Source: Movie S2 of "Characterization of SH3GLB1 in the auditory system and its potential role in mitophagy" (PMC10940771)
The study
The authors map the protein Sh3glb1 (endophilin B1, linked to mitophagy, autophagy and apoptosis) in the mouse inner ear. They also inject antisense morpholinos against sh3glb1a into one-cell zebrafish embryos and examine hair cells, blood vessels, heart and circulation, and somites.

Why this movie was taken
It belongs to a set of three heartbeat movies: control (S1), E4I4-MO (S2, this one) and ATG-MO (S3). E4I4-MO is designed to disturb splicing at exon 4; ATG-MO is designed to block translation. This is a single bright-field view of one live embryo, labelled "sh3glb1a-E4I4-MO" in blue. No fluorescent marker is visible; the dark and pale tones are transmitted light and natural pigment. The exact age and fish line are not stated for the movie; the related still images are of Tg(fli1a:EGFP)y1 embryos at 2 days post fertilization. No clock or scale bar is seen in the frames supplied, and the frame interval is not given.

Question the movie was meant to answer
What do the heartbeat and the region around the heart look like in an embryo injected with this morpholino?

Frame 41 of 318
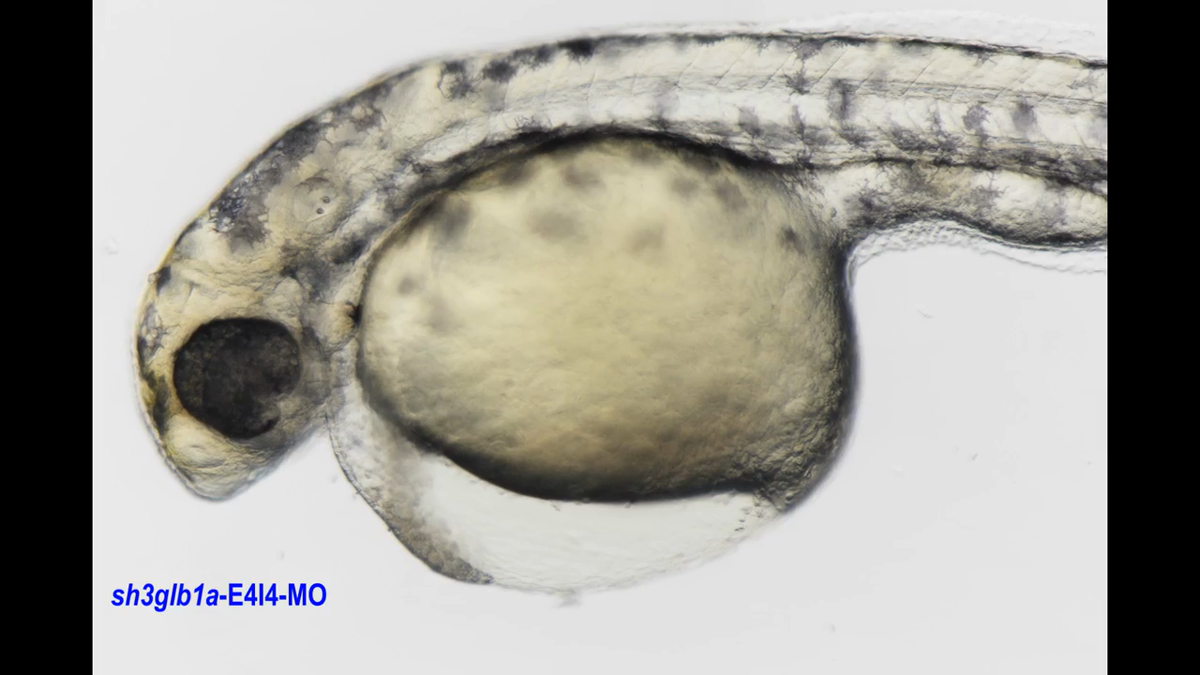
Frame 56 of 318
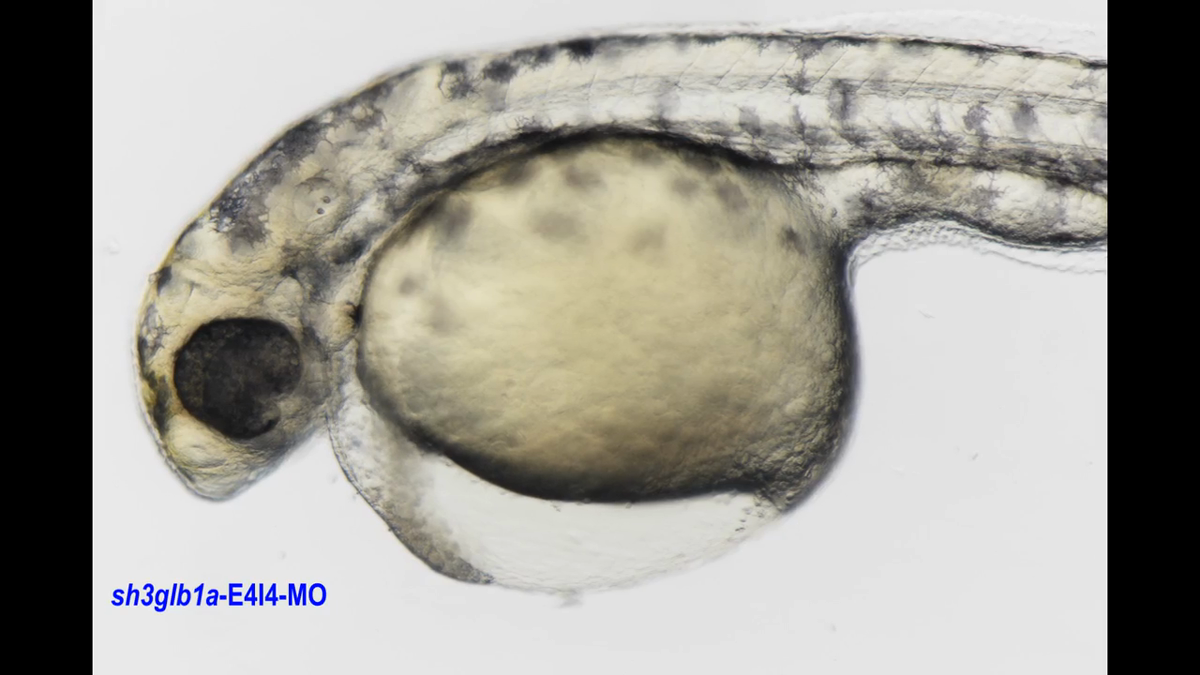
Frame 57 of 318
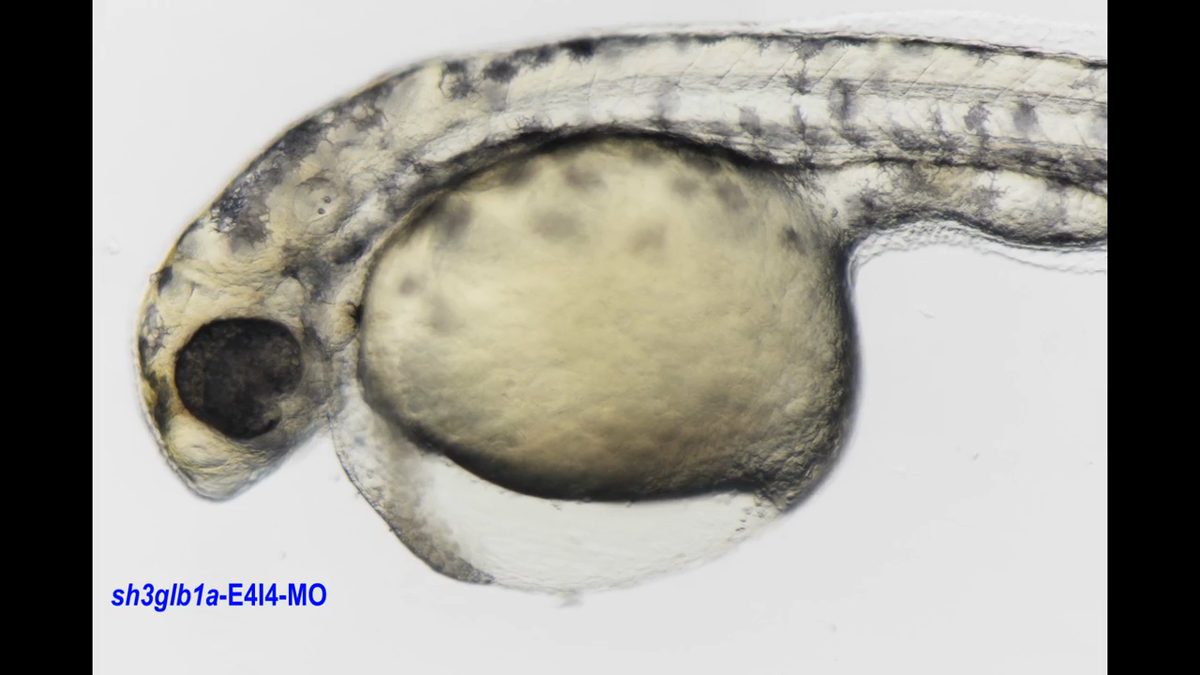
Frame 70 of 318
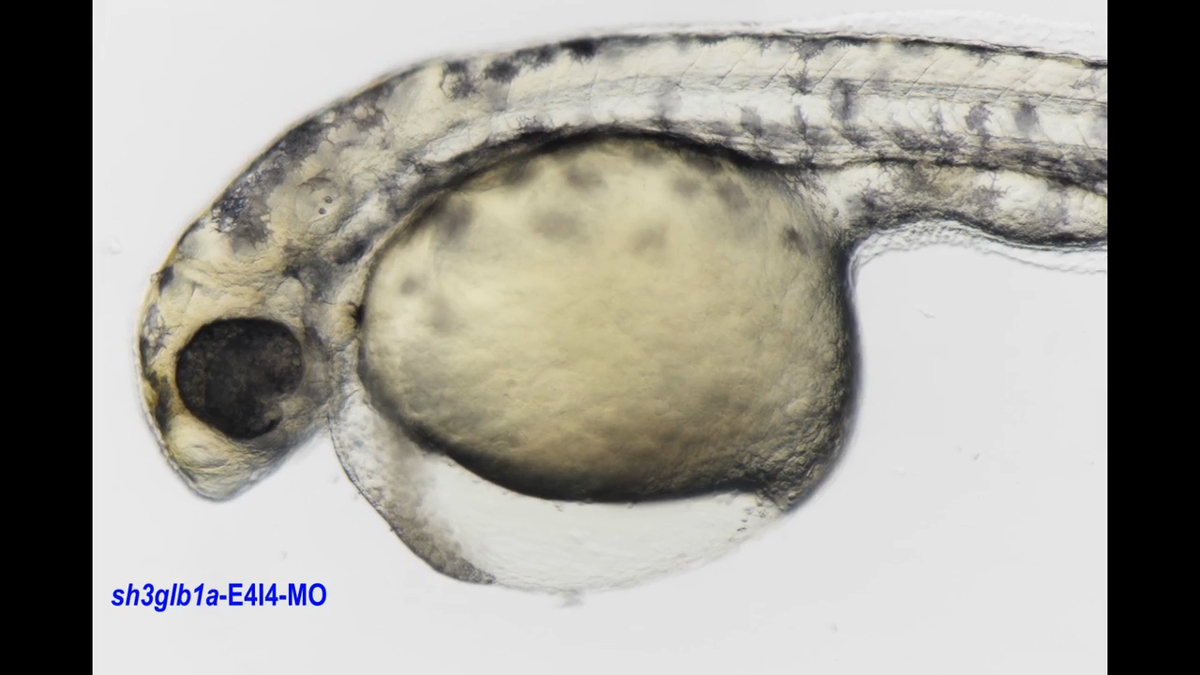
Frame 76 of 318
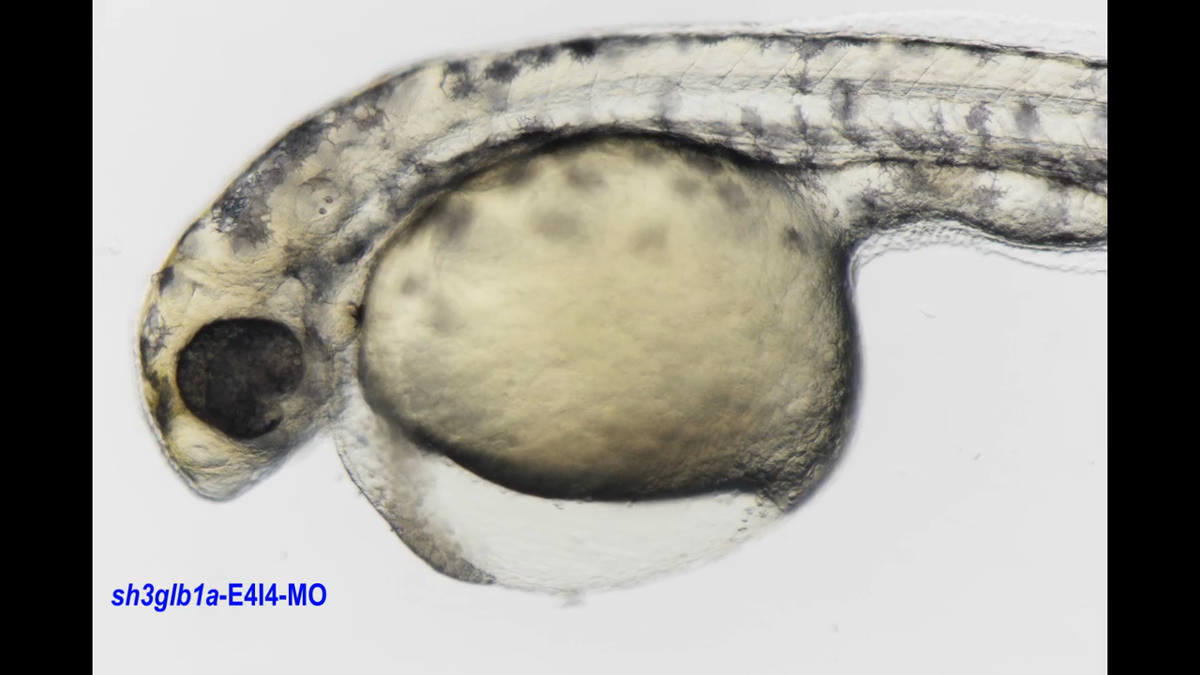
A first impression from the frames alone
Long beat intervals recur every fourth beat, which suggests a very steady rhythm sampled by a slow camera. The contraction onsets in the notes are separated by 25, 18, 19, 18, 25, 20, 18, 19, 25, 18, 19, 19, 26 and 18 frames. A long interval comes back every fourth beat, and the four-beat group lasts 80 to 82 frames each time. Camera views are held for about six frames, so short intervals are about three views and long ones about four. A steady heart with a period near three and a quarter views would give exactly this pattern. Beat depth partly follows the same order: the pulls after the first three long intervals are shallow and deeper ones come later in the group. The simplest inference is a regular pacemaker caught at a slowly changing phase, so the uneven depth is not weak and strong beats. A real dropped or delayed beat every fourth cycle, as in partial conduction block, would look similar and is less likely but not excluded.

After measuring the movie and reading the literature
Slow camera makes a steady heartbeat look uneven
In this one filmed fish embryo, the long gap that seems to follow every few heartbeats, and most of the uneven beat depth, are what a camera taking about three pictures per apparent beat would show of a steady heart.

Not tested: no high-speed film exists here, chambers were not tracked separately, and the camera interval is unknown. What follows concerns one embryo and 15 apparent beats.

The observation is real. Most beats come 18-20 file frames apart, and about every fourth interval is about 25. By my peak picking 4 of 14 intervals are long, recurring after 3, 4 and 4 intervals. The first reader's interpretation holds: the gap is best explained by the camera.

The file holds each camera view for 6.25 frames, and one of 51 views is a duplicate. The embryo's slow drift serves as a rough clock. Its steps are noisy, but only the duplicate is followed by a step that roughly doubles in every tracked body region. After drift correction, heart motion follows one period of 3.258 views (R2 0.96-0.97). Such a beat must be recorded as three views or four, with a four on average every 3.9 beats.

The strongest evidence is folding. All 50 usable views lie near one narrow cycle, with views from different beats interleaved. Ordering by this period gives roughness 0.105; five other orderings give at least 0.34, and 5,000 shuffles at least 1.07. With each beat left out of its own template, 15 of 15 lie within 0.09 view of a steady grid and none of 14 intervals is near four views. I would expect a real 3-3-3-4 rhythm to scatter about 0.28 view; I measured 0.048. I did not simulate it. Sampling phase alone predicts peak depth with r = 0.95.

Some measurements are less tidy. Timing wanders slowly, one interval is 3.13 views, the half-movie fits both give slightly longer periods than the whole, and individual peaks miss prediction by up to about 200 units. Small real changes in rate or strength are therefore possible.

The control and ATG-morpholino hearts, one embryo each, also fold to one cycle, at 2.40 and 2.77 views per beat. They do not show the same 3-3-3-4 pattern, as their ratios predict. Their individual beats were not timed.

The paper calls morphant hearts slow and abnormal; I found no trace, rate or frame interval. With so few views per beat, these movies cannot separate 0.307 from 0.693 cycles per view. The face-value rate agrees with the authors, and I think it more likely.

Undersampling of beating hearts is well described. Only its presence in this movie is new. Knowing the camera interval could narrow the rate; seconds of fast video would settle both rate and rhythm.

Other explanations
(1) A true pause or dropped beat about every fourth cycle: about 3%. FOR: the coarse view intervals look the same. AGAINST: by my reasoning, a 3-3-3-4 heart would step away from the steady grid with a scatter of about 0.28 view; measured 0.048. Its 3-view beats should repeat the same sampled depths; instead depths change in order of phase. A pause combined with matching depth changes is not strictly excluded.
(2) Strong and weak beats as the main cause: about 3%. FOR: sampled depth varies about 30-fold; residual misses reach about 200 units. AGAINST: r = 0.95 from phase alone over 15 beats. Small real variation is not excluded.
(3) Uneven camera timing: about 1%. FOR: one duplicated view; drift steps are noisy (0.3-0.8 px in trunk and yolk, 0.3-0.6 px in the head outside the duplicate). AGAINST: a missed view should roughly double the step in every region together, as it does only after view 8.
(4) Compatible with the main reading: the steady heart is faster than the camera can follow, 0.693 rather than 0.307 cycles/view: about 15%, a judgement. The pixels cannot distinguish these (sampling theory). 'Beat' in all counts means apparent beat; if aliased, each count covers more true beats.

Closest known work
Nearest: PMC4263077 (opened), review of optical gating. Same: when frame rate is not a multiple of heart rate, frames from successive beats interleave into one cycle. Differs: used on purpose at higher frame rates.
PMC7720908 (opened): aliasing on zebrafish hearts; warns that motion seen under strobed sampling may not be the true sequence. Differs: a method paper, no apparent skipped beat.
PMC2291041 (opened): 2 dpf rate 141 +/- 14 bpm at 22 C without anaesthesia; MS-222 depresses function. Differs: continuous wall tracking.
PMC2664803 (not opened, abstract only): heartbeat regularity from video of anaesthetised embryos.
Left as new: only that this particular published movie contains the effect. One search for SH3GLB1 and heart rate gave no match.

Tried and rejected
Whole-frame registration whose window included the fixed black bar gave almost no drift although the embryo moves; redone with embryo-only windows. The first timing fit gave scatter 0.122 view because a sixteenth beat at the movie's end, with almost no views, returned 0.48; without it, and with each beat left out of its own template, scatter is 0.048. Fitting half or other fractions of the frequency did worse (next best R2 about 0.65 against 0.96). Folded montages of three hearts did not settle chamber order or the true rate.

